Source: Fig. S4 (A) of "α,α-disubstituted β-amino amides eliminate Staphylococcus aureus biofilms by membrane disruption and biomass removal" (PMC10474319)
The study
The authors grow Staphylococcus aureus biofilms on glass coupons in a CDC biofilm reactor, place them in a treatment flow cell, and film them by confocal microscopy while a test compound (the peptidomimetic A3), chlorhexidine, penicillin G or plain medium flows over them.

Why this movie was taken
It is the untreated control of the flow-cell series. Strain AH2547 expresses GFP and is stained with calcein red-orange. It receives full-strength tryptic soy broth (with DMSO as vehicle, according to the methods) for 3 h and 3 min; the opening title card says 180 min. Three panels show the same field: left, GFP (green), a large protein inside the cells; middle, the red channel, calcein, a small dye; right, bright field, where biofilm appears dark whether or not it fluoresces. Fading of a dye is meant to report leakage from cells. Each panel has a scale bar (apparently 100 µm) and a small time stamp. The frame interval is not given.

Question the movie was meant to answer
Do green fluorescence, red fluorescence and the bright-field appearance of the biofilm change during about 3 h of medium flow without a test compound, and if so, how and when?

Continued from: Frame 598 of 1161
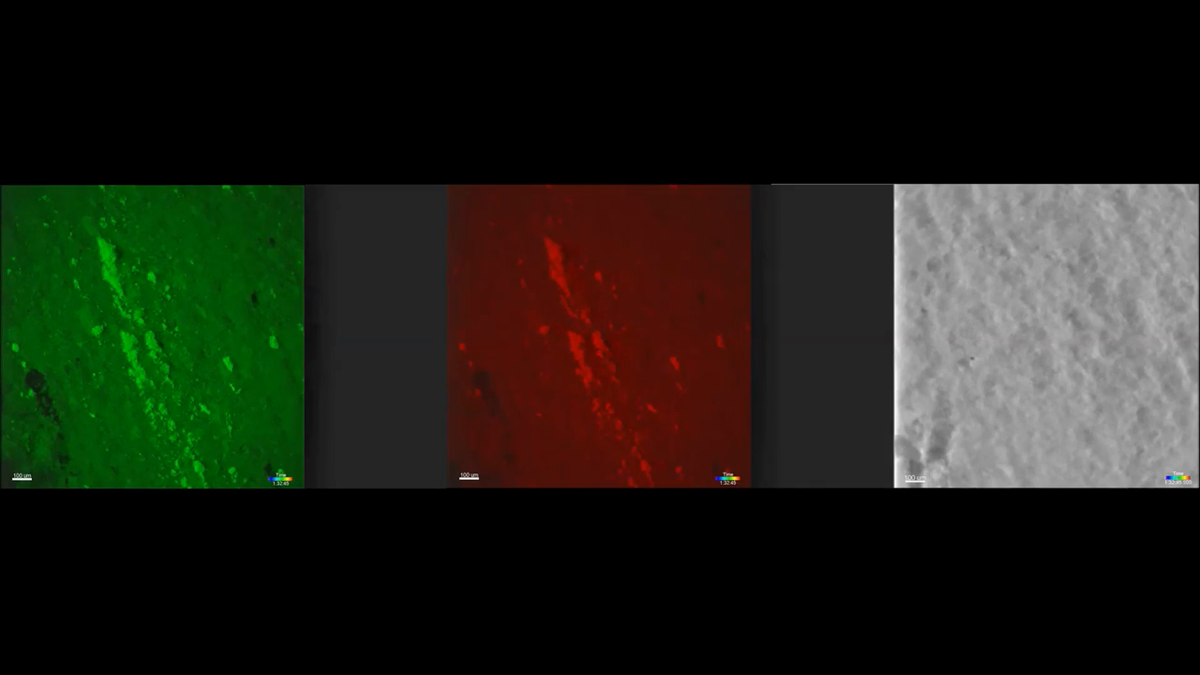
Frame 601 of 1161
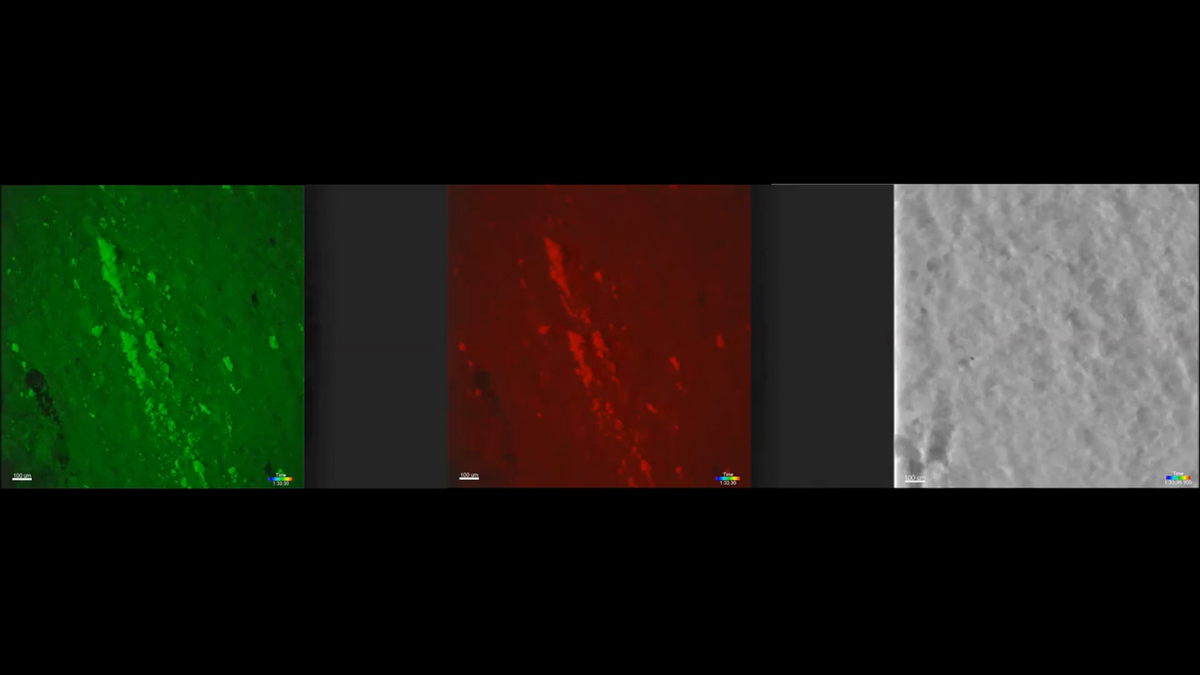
The biofilm did not measurably change over this interval of under a minute (the clock reads about 1:32:45 to 1:33:30). Its cells keep GFP and calcein in the same band and aggregates, and a very slight calcein difference across the whole field is no larger than the variation between neighbouring frames, so it is not evidence of leakage.

The marker-poor region near the edge also keeps its outline, and the small aggregates beside it still hold both markers. Whatever makes that region dim, whether thinner biofilm, low focus or marker-poor cells, is not spreading into neighbouring clusters as a front of lysis or dye loss. Any filling-in by marked cells is too slow to see in a minute. The matrix still anchors every resolvable cluster, and the bright-field texture and lodged material stay put. Growth or shedding of single cocci would be too fine to see.

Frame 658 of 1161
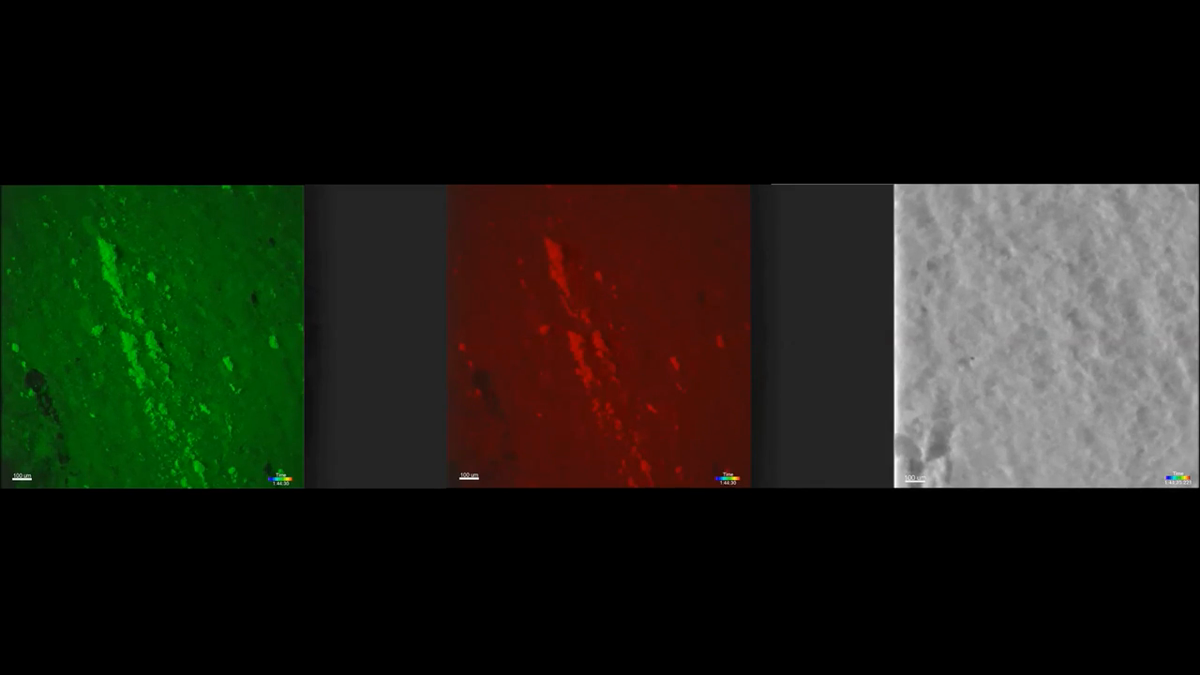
The attached biofilm stays anchored and keeps both markers to about 1 h 44 min, while the biomass lodged near the edge slowly changes form. In bright field, its dark elongated piece gradually takes a more angular outline with a darker lower end, and the dark area near the snag grows by roughly a tenth rather than shrinking. The same piece stands out in GFP, so it is made at least partly of marker-bearing cells. Flow may be bending it or packing it together, more biomass may be catching on it, or its cells may be growing; these frames cannot separate those.

The neighbouring marker-poor region largely keeps its GFP outline as the piece deforms, so shading by the piece is unlikely to explain it: the attached biofilm there may be thinner, out of focus or low in marker.

Calcein and GFP in the thin sheet dim at most slightly, without a step, and no individual cluster visibly empties, so there is still no sign of widespread lysis. Most cluster outlines are unchanged, although the flank of the band's upper end looks slightly fuller.

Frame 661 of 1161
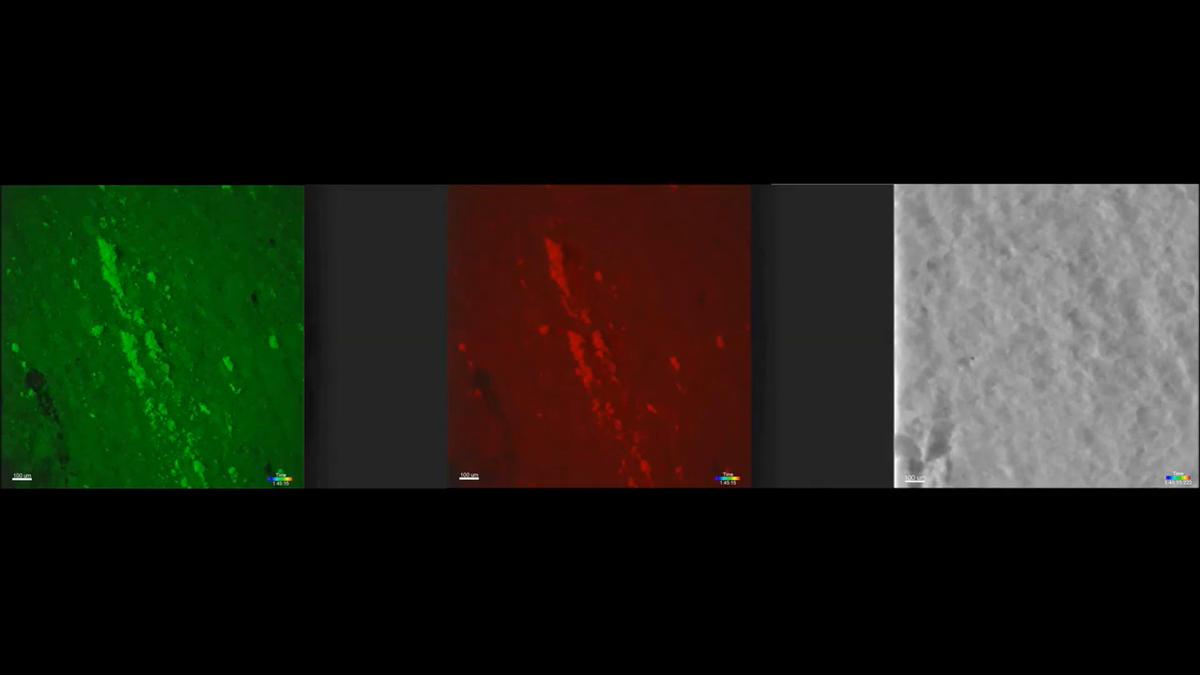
The biofilm did not measurably change over this interval of under a minute (the clock reads about 1:44:30 to 1:45:15). Its cells keep GFP and calcein in the same band and aggregates. The slight calcein differences, spread across both sheet and clusters, are no larger than the variation between neighbouring frames, so they are not evidence of leakage or dye export.

The lodged material also holds its new angular outline in bright field. Its recent reshaping was therefore not a continuous, rapid collapse. The piece is probably caught firmly enough to resist the drag for now, and it may yield only occasionally as matrix strands stretch or break, although creep too slow to see in under a minute is possible. The neighbouring marker-poor region and the attached clusters keep their outlines, with no visible detachment.

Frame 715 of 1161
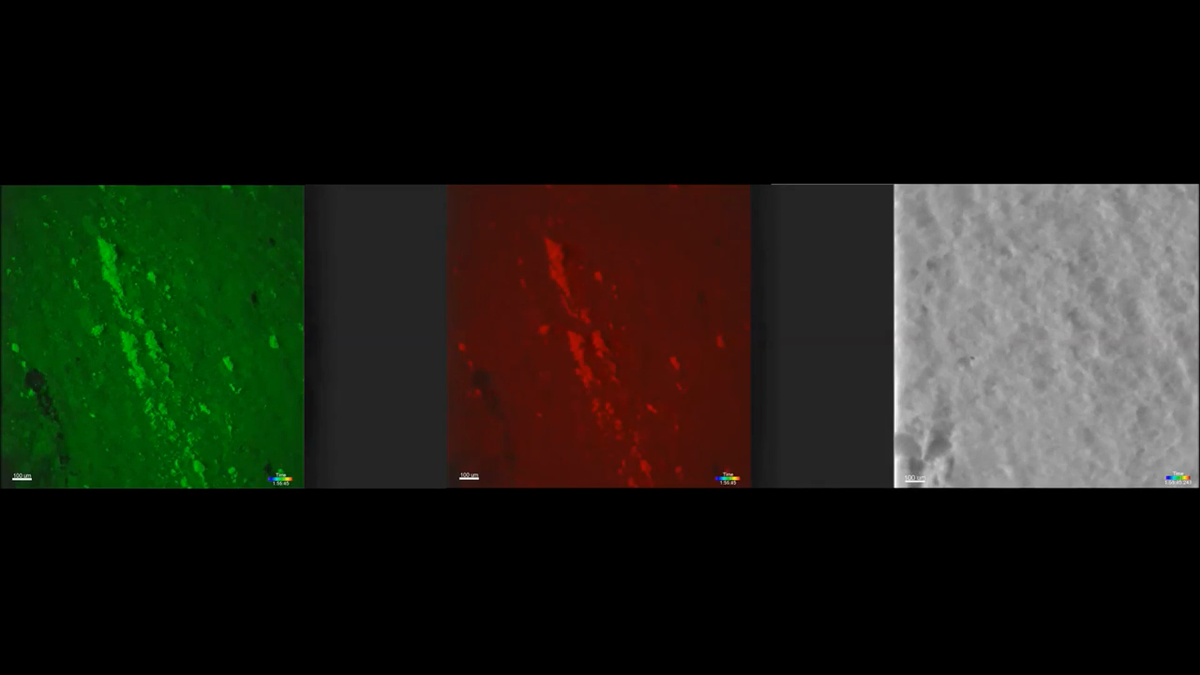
The biomass lodged near the edge keeps enlarging in bright field, and the attached biofilm now shows a first local expansion, as flow reaches nearly 1 h 56 min. The dark area at the snag increases by about 17% over about 11 min, mostly in its lower, angular lobe and a smooth rounded body beside it. The change is gradual, which fits slow deformation, accretion or growth of a matrix-bound clump better than my earlier suggestion that it yields only occasionally. The angular lobe also carries GFP as strongly as most of the nearby lawn. The neighbouring marker-poor region keeps its rounded end, so shading by this piece is unlikely to be the main reason it is dim.

The upper end of the main band, a narrow wedge at the start, now bulges on one flank and covers about a tenth more area in GFP. Local growth or swelling is probable, though cells pushed or tilted into focus would look similar, and most other clusters show no such change.

Calcein and GFP dim slightly together across the sheet, no cluster empties, and the cells give no sign of abrupt membrane failure or widespread lysis.

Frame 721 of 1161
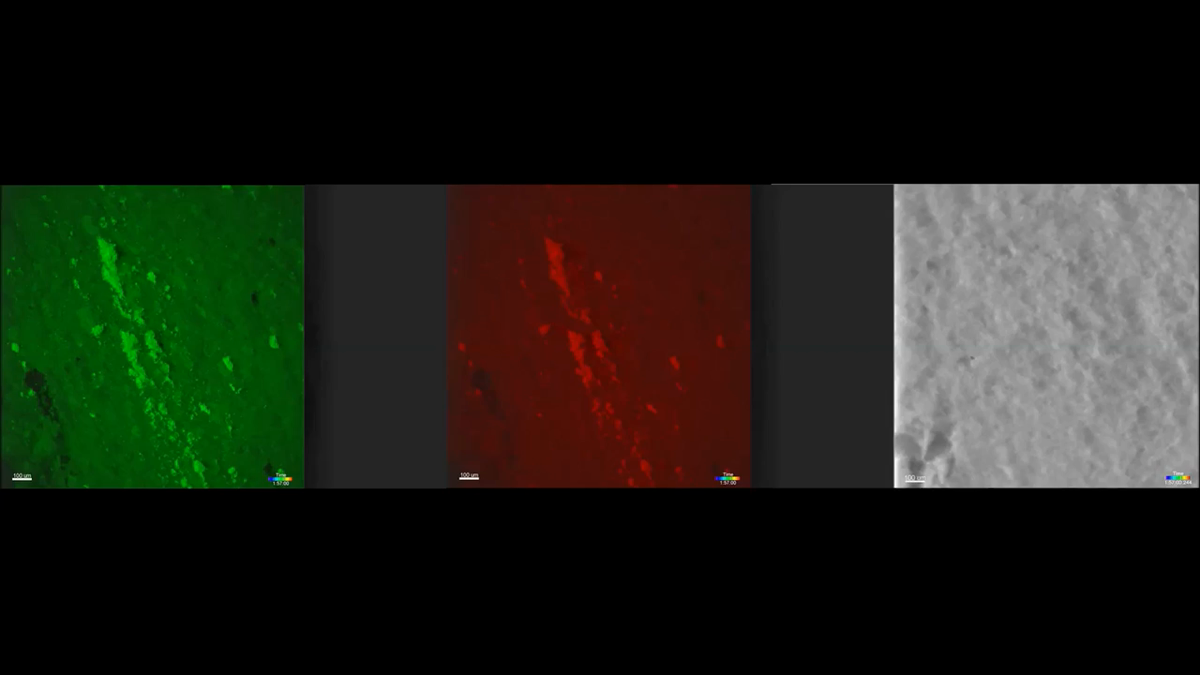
The biofilm did not measurably change over this interval of little more than a minute (the clock appears to read about 1:55:45 to 1:57:00). Its cells keep GFP and calcein in the same band and small aggregates, and the very slight field-wide shift in calcein brightness is no larger than the variation between neighbouring frames, so it is not evidence of leakage or export. No individual cluster empties, so close to two hours of medium flow still brings no sign of abrupt membrane failure.

The biomass lodged near the edge also keeps its outline, including a rounded clump beside the angular piece. That fits enlargement or deformation too slow to show in a minute, although small occasional slips would look the same. The bulge at the band's upper end is likewise unchanged. The neighbouring marker-poor region neither fills in nor spreads, and the matrix still anchors every resolvable cluster.

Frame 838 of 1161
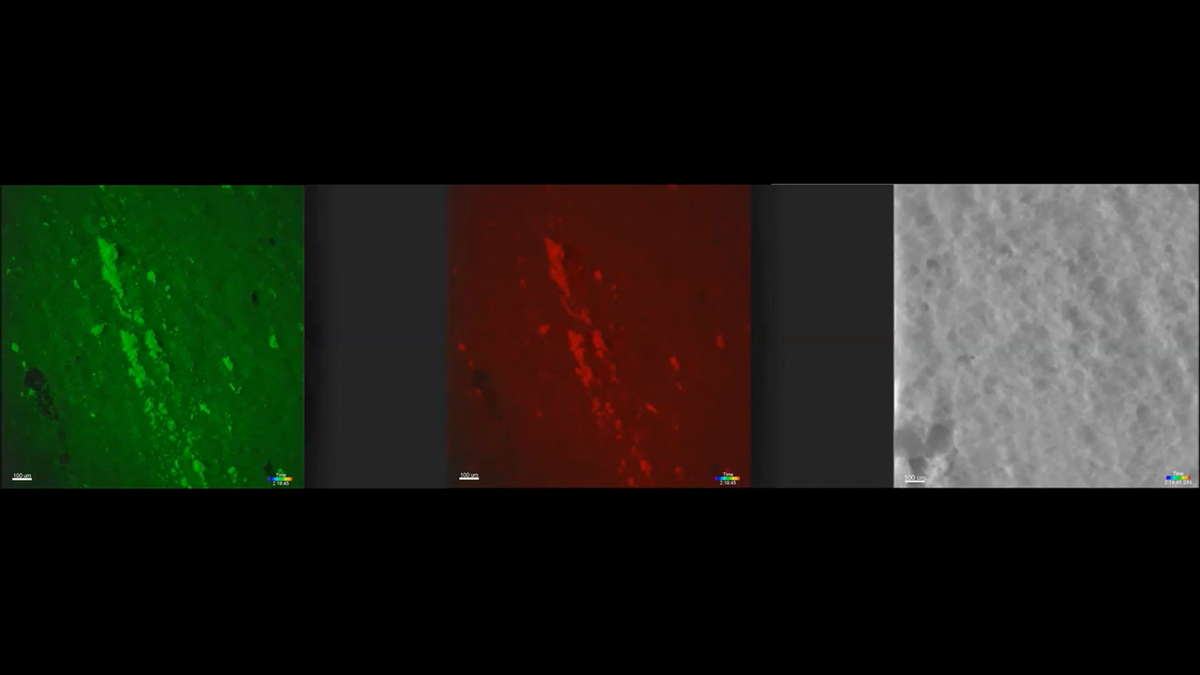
The biofilm expands locally through most of this interval, then its edge by the snag suddenly looks poorer in both markers. The upper end of the main band broadens from a wedge to a knob, now almost a fifth larger in GFP than at the start, and calcein fills it too; growth or swelling is probable. The lodged clumps gradually round and merge in bright field, while the main one still carries GFP.

The late change is different in kind. Between about 2 h 17 min and 2 h 19 min, GFP and calcein in the adjoining corner fall by roughly a third or more, far faster than the clumps had been changing. Transmitted light along that edge hardly alters, and the marker-bearing clump fades as well. Selective calcein leakage would spare GFP, and lysis of so many cells in about two minutes without disrupting clusters is unlikely. A local optical disturbance or a shift out of focus is more likely, with shading by displaced biomass as an alternative.

Elsewhere, clusters stay anchored with both markers. The sheet continues its gradual fading, by about 7% for calcein and 4% for GFP over this interval, and no cluster empties, so there is no sign of widespread membrane failure.

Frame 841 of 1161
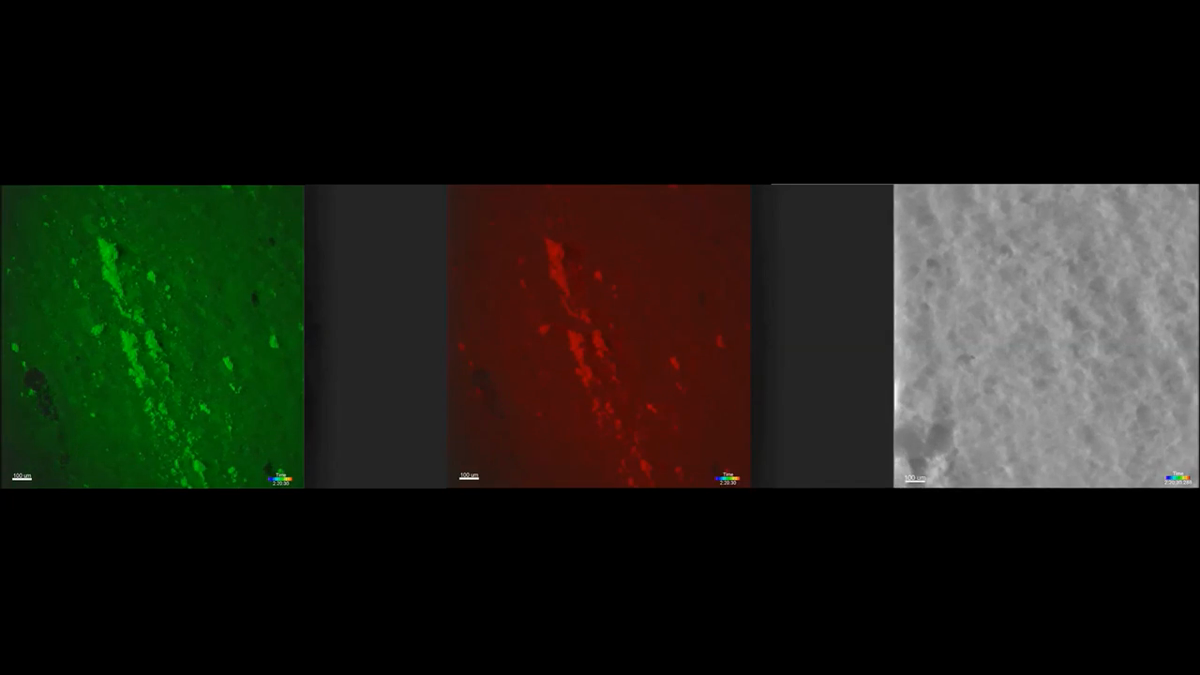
The biofilm along the edge by the lodged material looks still poorer in both markers, but this is more likely optical than a loss of cell contents. Over under two minutes (the clock reads about 2:18:45 to 2:20:30), the corner dimming persists, and a dim strip extends along much of that edge. Aggregates within it keep their positions and outlines. GFP and calcein differ greatly in size, so their fading together argues against selective calcein leakage. Lysis could release both, but would not readily explain so broad a strip over intact clusters.

The strip has lost roughly a quarter of its fluorescence since the dimming began, whereas transmitted light there has fallen by only about 1%, and the clumps shift only slightly. Absorbing biomass would be expected to darken bright field more than that. Degraded focus or light collection fits better, although scattering material above the lawn is not excluded.

Away from the edge, the band and aggregates remain anchored with both markers, giving no sign of general membrane failure.

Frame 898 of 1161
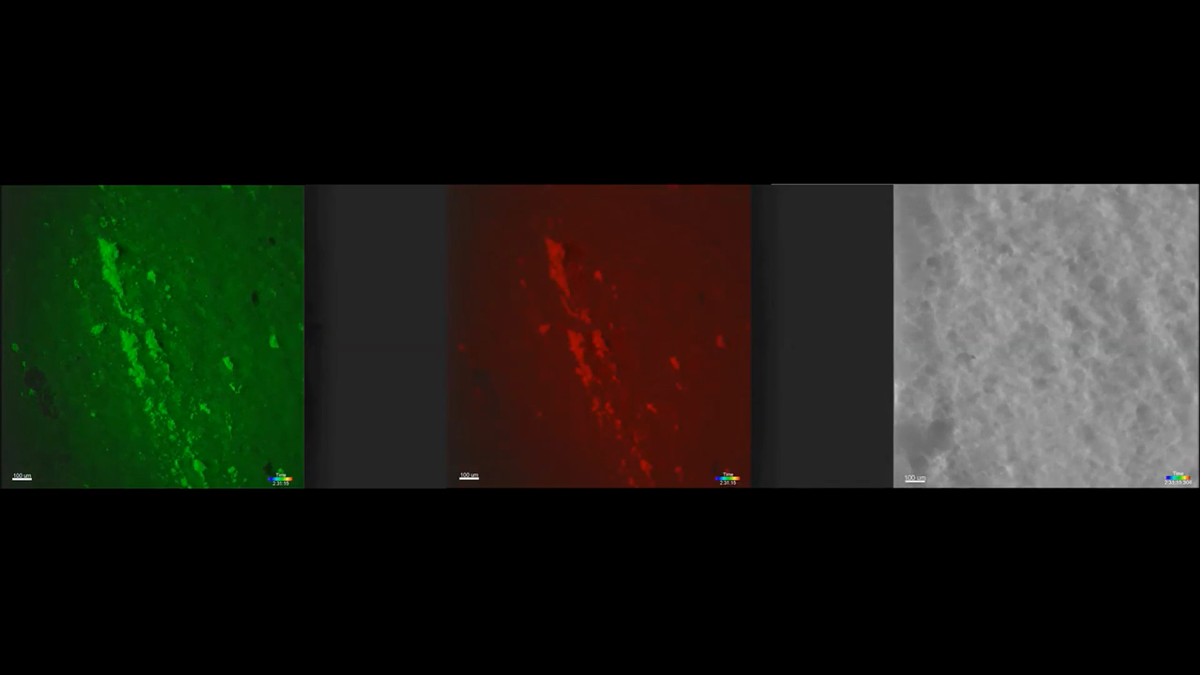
The attached biofilm along the edge probably still holds its contents, while an optical disturbance over it widens. Over about 11 min (the clock reads about 2 h 31 min), the dim strip deepens and spreads inward as a smooth gradient, taking GFP and calcein down together. Small aggregates inside it grow fainter but keep their positions and outlines. Close to the edge only about a third to a half of the fluorescence remains, yet transmitted light has fallen by less than a tenth; bright field there mainly loses sharpness, and the lodged clumps blur.

Loss of fluorescence and sharpness with most light still passing fits defocus, failing optical contact or refraction better than opaque biomass gathering over the lawn. Calcein leakage should spare GFP, and lysis should not blur bright field. Hidden lysis under the dim strip cannot yet be ruled out.

Away from the edge, the main band and its neighbouring clusters stay anchored with both markers, and none empties. The cells there still show no general membrane failure, so whole-field averages from this stage would overstate marker loss.

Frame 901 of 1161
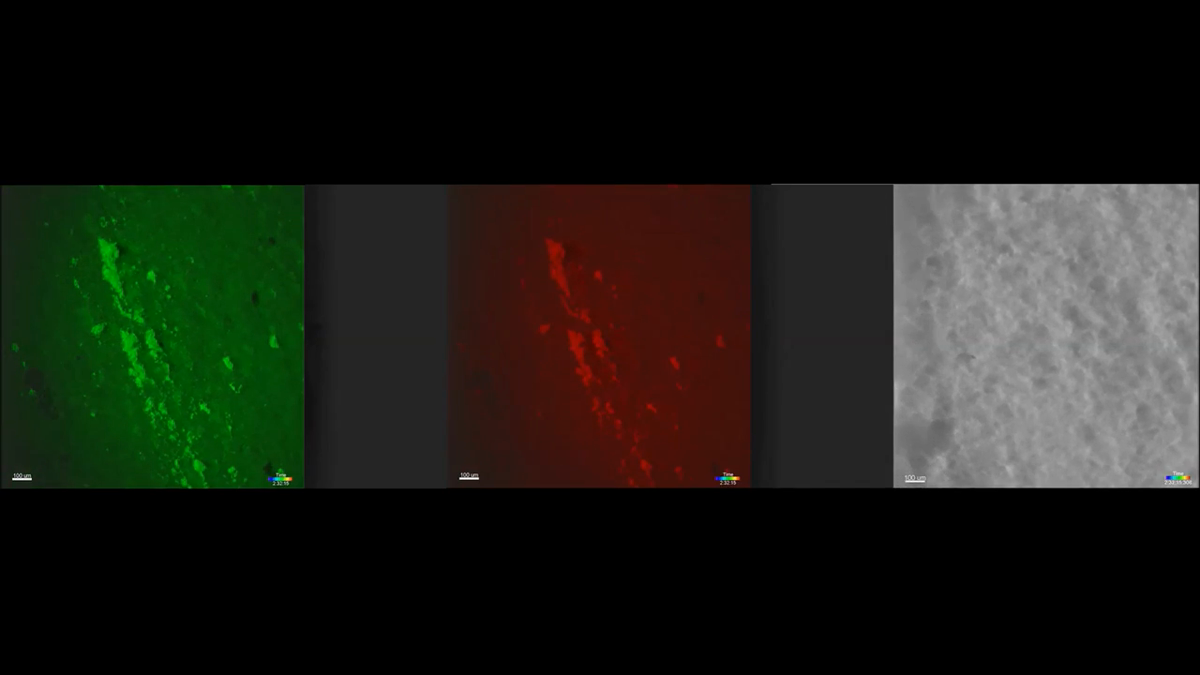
The dim margin over the biofilm keeps growing, now fast enough to see within about a minute (the clock reads roughly 2:31:15 to 2:32:15). GFP and calcein dim together, step by step, from the edge toward the main band. The older marker-poor region now stands out less because the lawn around it has darkened too. Small aggregates inside the margin grow fainter but keep their positions.

Selective leakage of calcein would not take GFP with it. Lysis advancing as a front could, but it would probably release the two markers at different rates and disrupt clusters, and neither is seen. Bright field along this edge looks smooth and loses fine texture but stays nearly as bright as elsewhere, while the lodged clumps barely move. A disturbance of focus or of the optical path therefore fits better than an absorbing mass of biomass, though scattering material above the lawn remains possible.

Beyond the margin, the band and its neighbouring clusters still hold both markers, with no emptying or detachment.

